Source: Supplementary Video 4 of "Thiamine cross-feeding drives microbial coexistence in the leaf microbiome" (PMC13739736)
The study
The authors survey microbes on wild Arabidopsis thaliana leaves across Europe, then study how two of them relate: the oomycete Albugo laibachii, an obligate plant parasite, and the basidiomycete yeast Dioszegia hungarica. They use plant co-inoculation, genomics, yeast genetics and microscopy.

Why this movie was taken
It is one of six videos of hatched A. laibachii zoospores with live Dioszegia cells of strain EY, off the plant. Yeast from a fresh agar plate was streaked on a glass slide and zoospores in water were dropped on top; tape raised the cover slip to leave room for swimming. Light microscopy (x40 or x64 lens), no fluorescent marker, single panel. The caption refers to one zoospore and one EY cell; other objects are in view and nothing is labelled in the frames. For Videos 1 and 2, said to share the same conditions, frames are 0.167 s apart and playback is 10 times real speed at 60 frames per second. No clock is printed. Scale bar (black) 5 µm.

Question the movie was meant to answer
How does a zoospore move when it is near a Dioszegia EY cell?

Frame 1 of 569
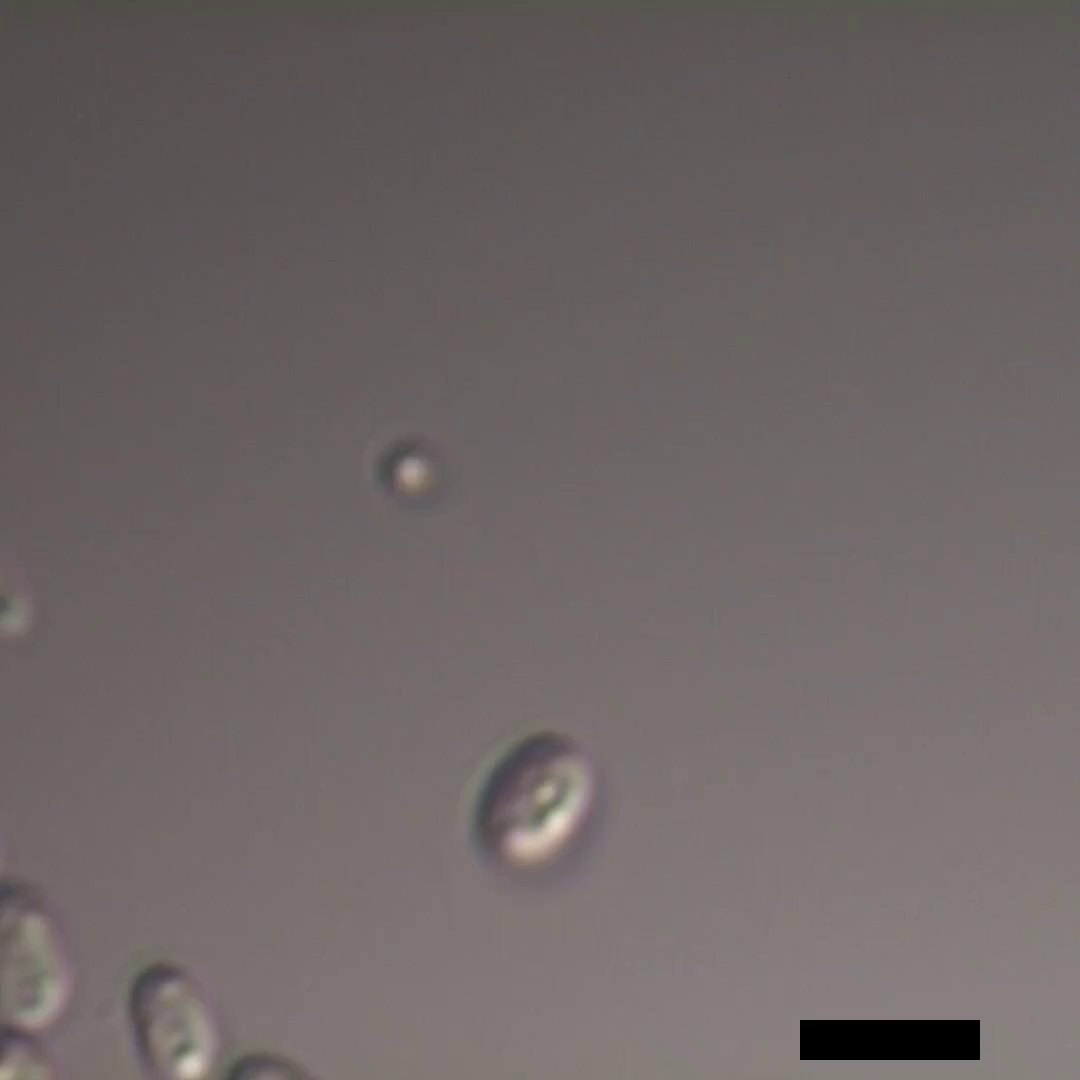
The system pairs a swimming parasite with a yeast that cannot swim. *Albugo laibachii* releases motile zoospores [PMC3130010]. Oomycete zoospores are wall-less and generally carry two flagella: in *Phytophthora* the hair-bearing anterior one gives most of the thrust and reorients the cell, while the smooth posterior one pauses during turns [PMC9068220]. They live on stored reserves, sense chemical and surface cues, and eventually stop, shed or retract their flagella and build a cyst wall before infecting. *Dioszegia* is a walled, budding yeast that moves only by drift or when pushed. With the leaf removed, the experiment asks whether a nearby EY cell alone changes a zoospore's path, through secreted compounds, surface contact or simple obstruction.

At the start, the lone oval cell is probably the EY yeast: it is smooth-edged, about 4 µm long, has granular contents, and resembles the clustered ovals nearby and the budding ovals in the companion movies. A round body of about 1.5 µm lies several micrometres away. In the companion movies, small round bodies of similar size are the main free objects besides the yeast, so the authors probably mean this one as the zoospore. Its identity is still uncertain, because *Phytophthora* zoospores are about 9 by 5 µm [PMC9068220]; a vesicle, bacterium or debris remains possible. No flagella are resolved, and one frame cannot show swimming. No contact is visible, making this the reference state for any later approach.

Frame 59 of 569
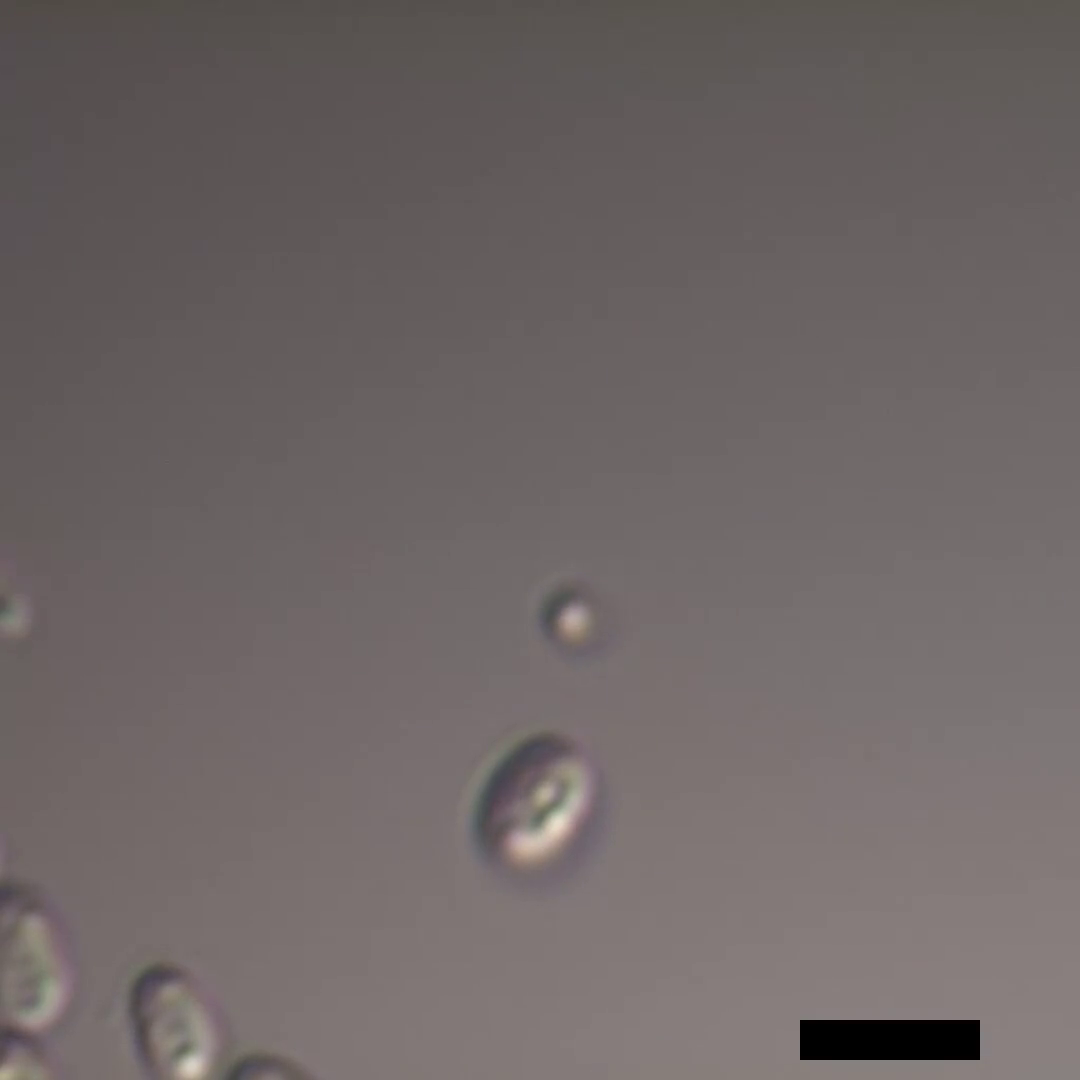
The small round body is the only mobile object here, so it is now the best candidate for the caption's zoospore, though its small size still leaves doubt. It jitters almost in place for roughly the first third of the interval, then travels about 6 µm on a gently curving course, closing to about 2.5 µm from the lone yeast. Within that run about four in five steps point along the net path, but their lengths and headings scatter widely.

If timing matches Videos 1 and 2, that run averages about 1 µm/s. This is far slower than free-swimming oomycete zoospores elsewhere, which run at about 110 µm/s in *Phytophthora infestans* [PMC11554144], so vigorous swimming is ruled out and at most it is swimming weakly. Thermal motion would carry a free 1.5 µm sphere this far in only about 1 in 25 such intervals, so the bias is suggestive but not decisive. A slow current also remains possible: the yeasts stay put, probably settled on the glass, so they would not reveal flow.

The path aims to one side of the yeast, so this approach does not yet show attraction. No contact is visible.

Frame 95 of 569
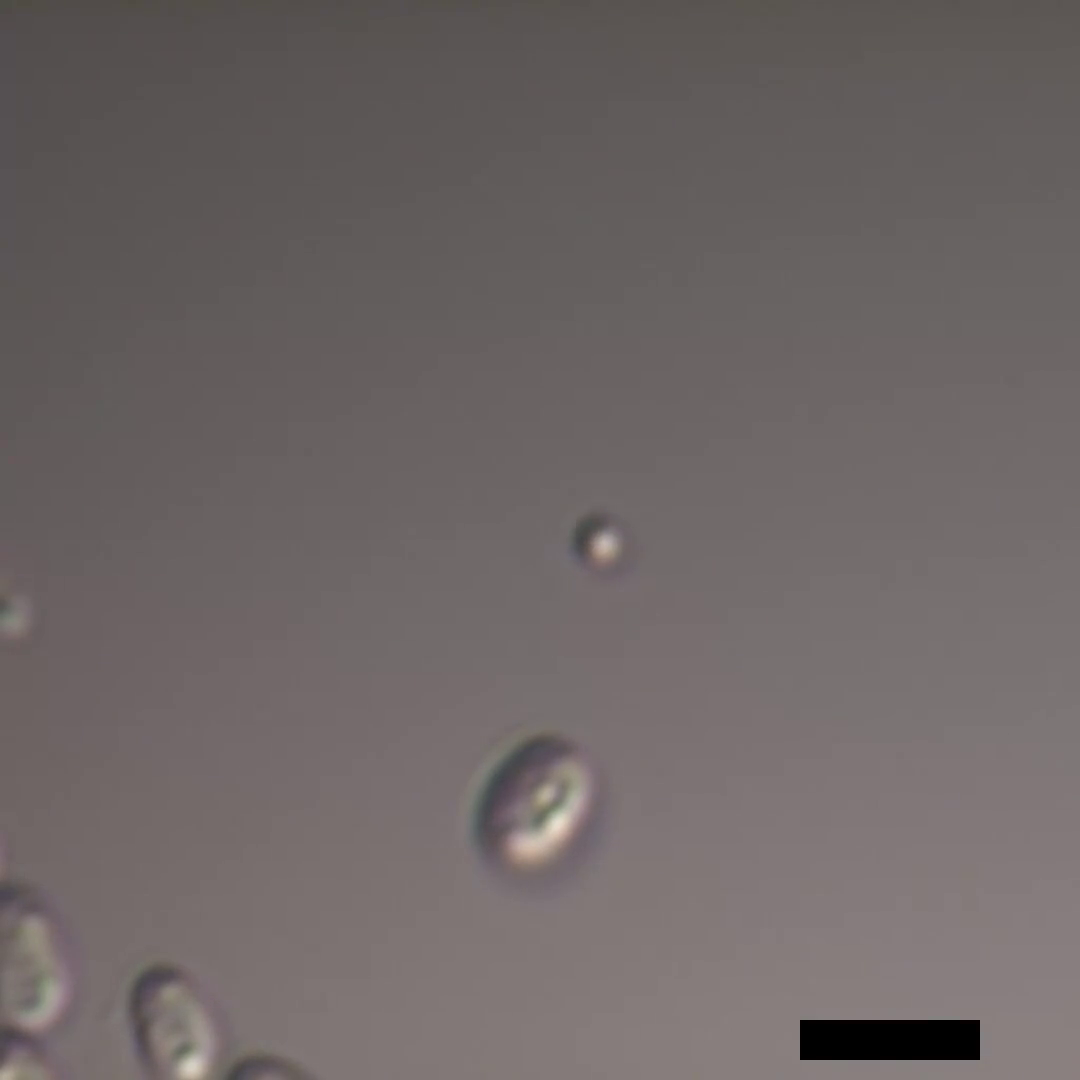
The presumed zoospore moves away from the yeast without having touched it, so its earlier approach ends as a near pass rather than attachment. It creeps outward, almost stalls about midway, then moves off faster, widening the gap from about 2.5 to 4.5 µm. The yeast stays fixed and unchanged, so the body's own movement opens the gap.

The switch from approach to retreat argues against a steady one-way current. However, if timing matches Videos 1 and 2, the body covers only about 2.3 µm in 6 s, roughly what Brownian motion could give a 1.5 µm particle in water. This stretch therefore does not show active swimming, and it weakens the case for the body being a vigorous zoospore. With no contact, simple collision cannot explain the departure. A secreted yeast cue could in principle repel it, but a weak flagellar turn or random drift would look the same.

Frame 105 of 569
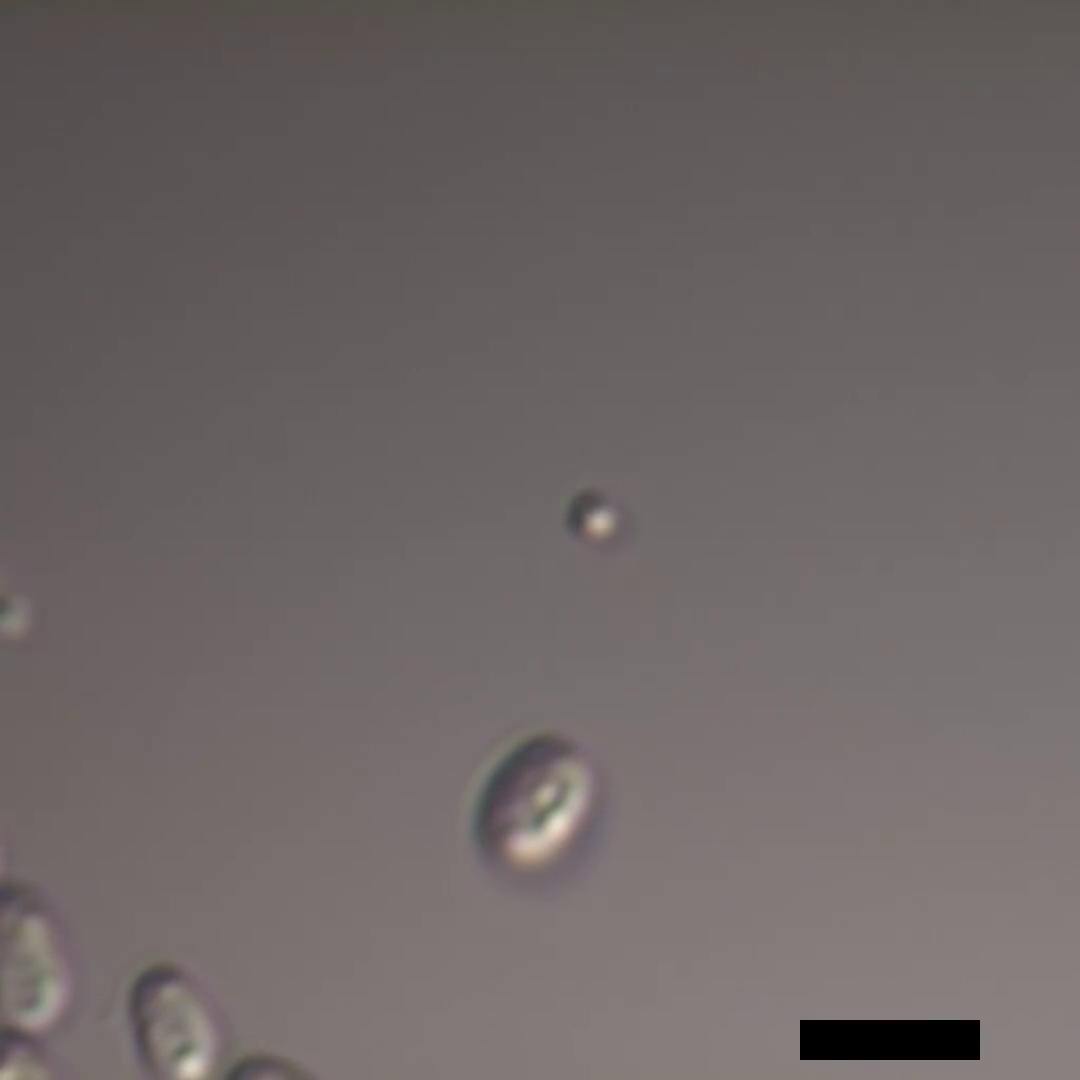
The presumed zoospore now jitters rather than swims: it steps outward from the yeast by a little over 1 µm, shifts sideways, then falls back more than half a micrometre, ending with the gap only slightly wider, at about 5 µm. A cell driven by beating flagella would normally hold a heading through this interval, yet successive steps here change direction repeatedly.

If timing matches Videos 1 and 2, the steps of roughly 0.3 to 0.8 µm every quarter to third of a second are about what thermal motion gives a 1.5 µm sphere in water. The body is therefore probably being jostled by the water, which fits a zoospore whose flagella are stopped or lost, or a particle that was never motile. Weak, irregular beating remains possible.

The partial return also weakens the idea that a yeast cue is steadily repelling it. The yeast is unchanged, and no contact occurs.

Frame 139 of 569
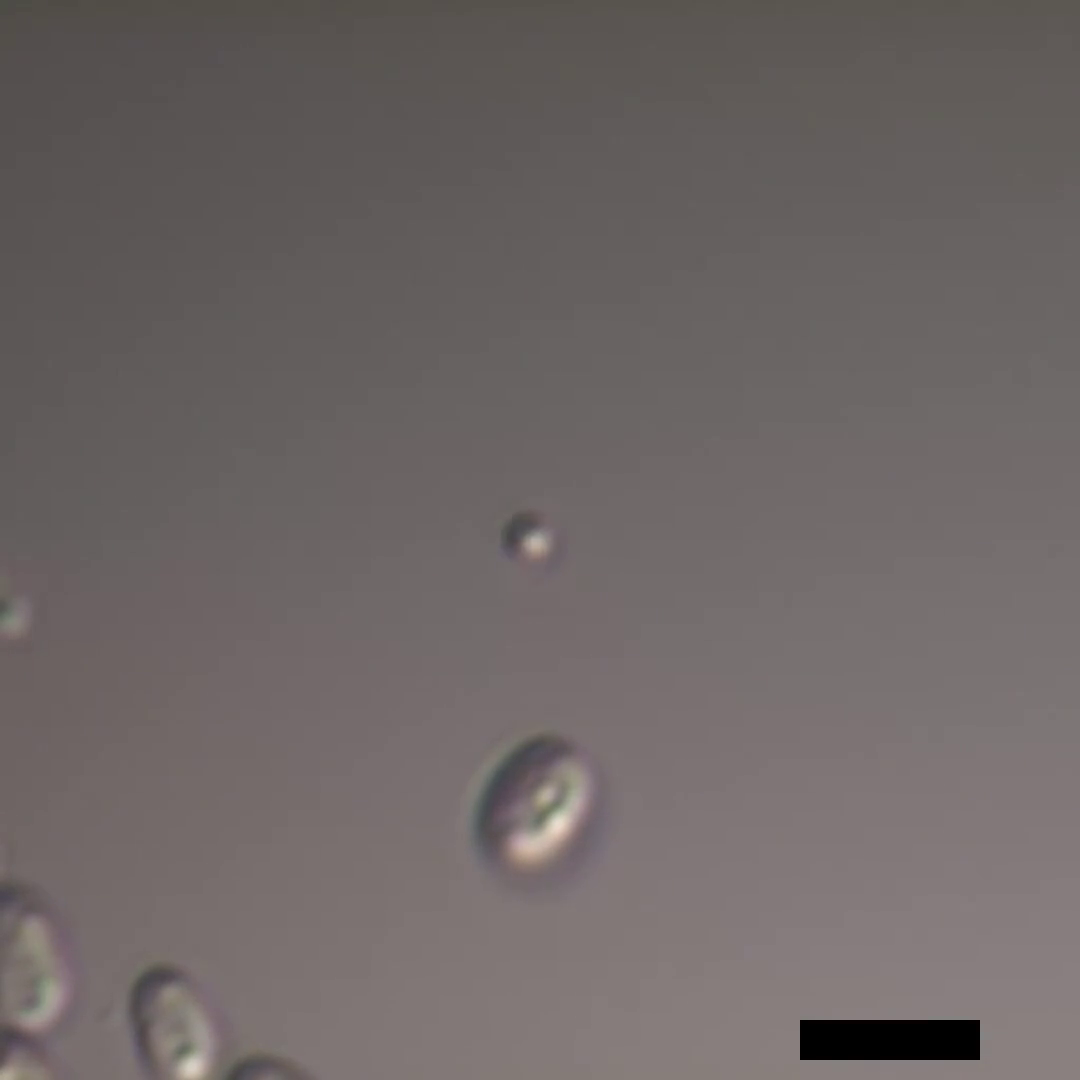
The presumed zoospore wanders beside the yeast without holding a heading. It moves about 1.2 µm toward the yeast, pauses, jumps nearly 2 µm sideways and outward, then makes shorter steps in and out. The gap narrows to roughly 4 µm twice and ends near 4.7 µm, so the body neither homes in on the yeast nor is steadily driven away.

If timing matches Videos 1 and 2, steps averaging about 1 µm per second and a net shift of only about 2 µm in nearly 6 s are close to what thermal motion would give a free 1.5 µm sphere in water. This strengthens the view that the water, rather than beating flagella, moves the body, though feeble, irregular beating could still add to it. The yeast stays fixed and no contact occurs, so this stretch gives no clear evidence of a yeast effect: a cell that had already lost motility and a non-motile particle would look alike.

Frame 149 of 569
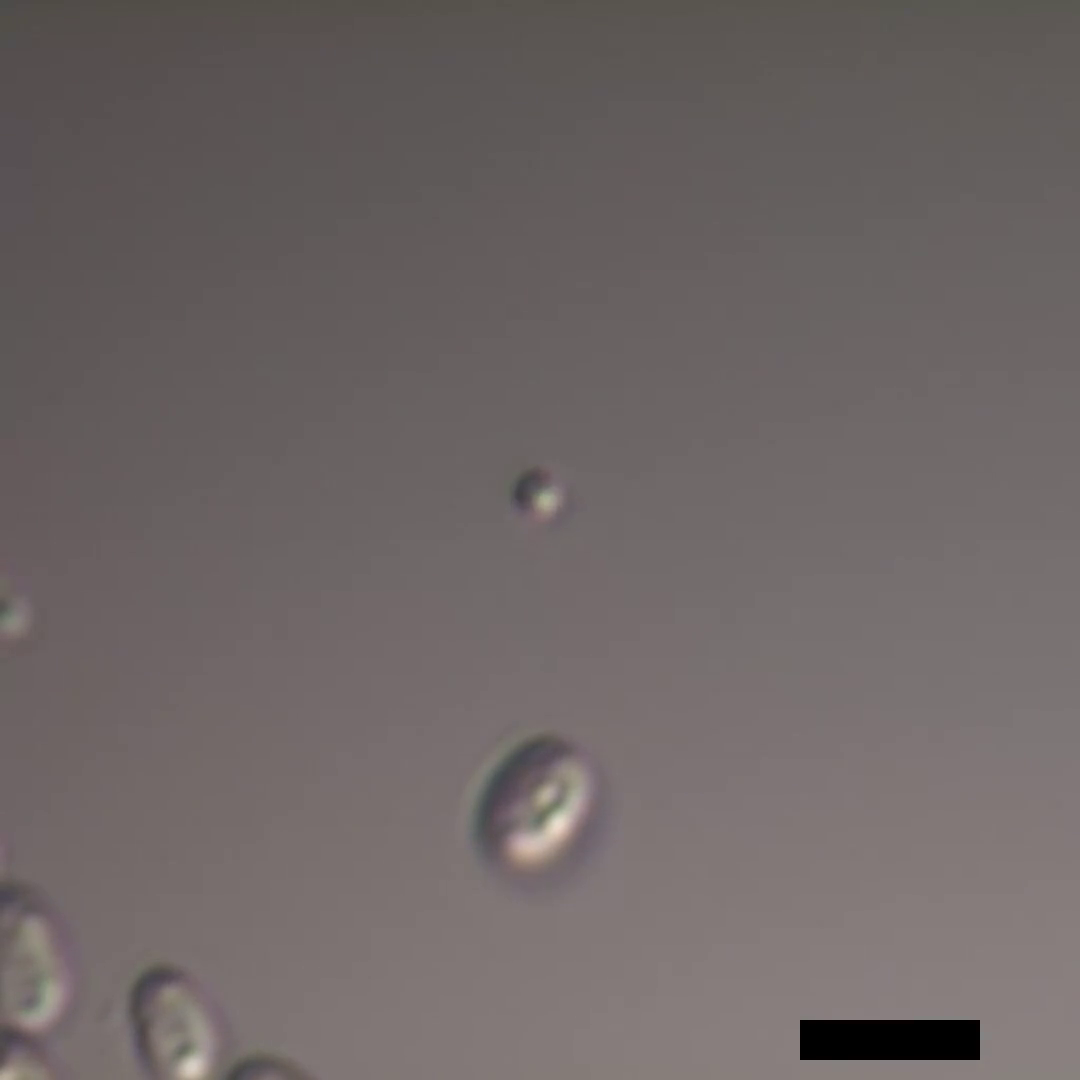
The presumed zoospore drifts a little farther from the yeast, again without a sustained heading. Nearly 1 µm of outward movement comes in the first step. It then creeps outward, falls back slightly, shifts sideways and edges out again, leaving a net shift of about 1.2 µm and a gap of nearly 6 µm.

If timing matches Videos 1 and 2, thermal motion would typically carry a 1.5 µm sphere about 1.4 µm in this 1.7 s, so even the larger opening step needs no flagellar push. Feeble beating cannot be excluded, and the wider gap alone is not evidence of repulsion by the yeast.

A similar small body, partly cut off at the edge of view and far from the lone yeast, stays in place. It is probably stuck to the glass, whereas the presumed zoospore remains free in the water, neither attached nor visibly settling to encyst. The yeast is unchanged.

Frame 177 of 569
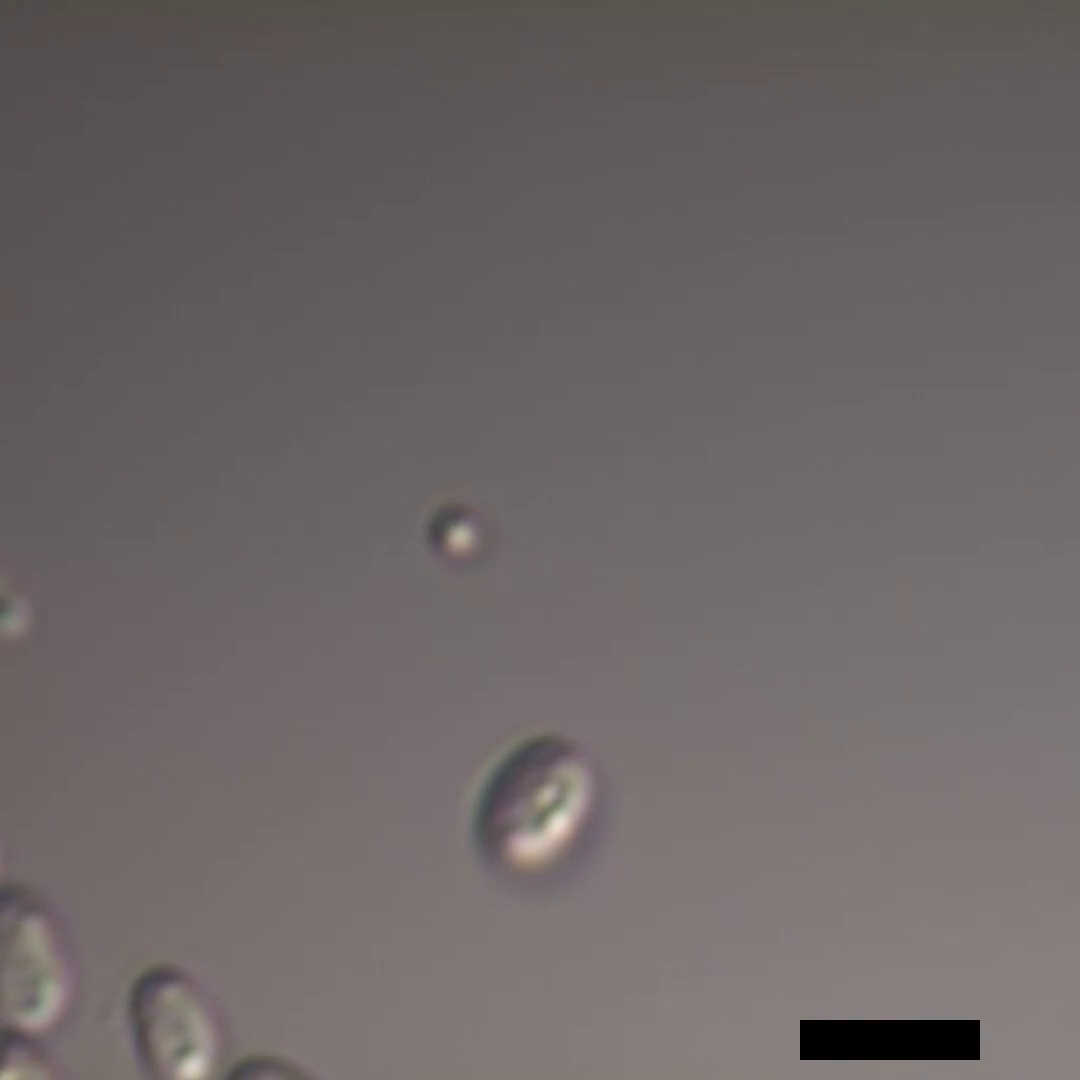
The presumed zoospore wanders around the yeast's flank rather than leaving, so its earlier outward drift did not develop into a retreat. It shifts about 0.5 µm sideways and almost stalls. Midway it jumps outward by about 1 µm in a single frame, to a gap of about 7 µm, then falls back within about half a second. It ends after a bend back toward the yeast and a slow creep, with the gap slightly smaller than at the start, about 5.4 instead of 6 µm.

If timing matches Videos 1 and 2, the net 2.5 µm in 4.7 s is about what thermal motion would give a 1.5 µm sphere in water, and one such jump is rare but not surprising in a stretch this long. The sideways drift is more consistent than in the last stretch, so feeble beating or a slight current could contribute, but neither is needed. With no turn aimed at the yeast and no contact, nothing here indicates attraction or repulsion. The body stays round and mobile without attaching, and the yeast is unchanged.

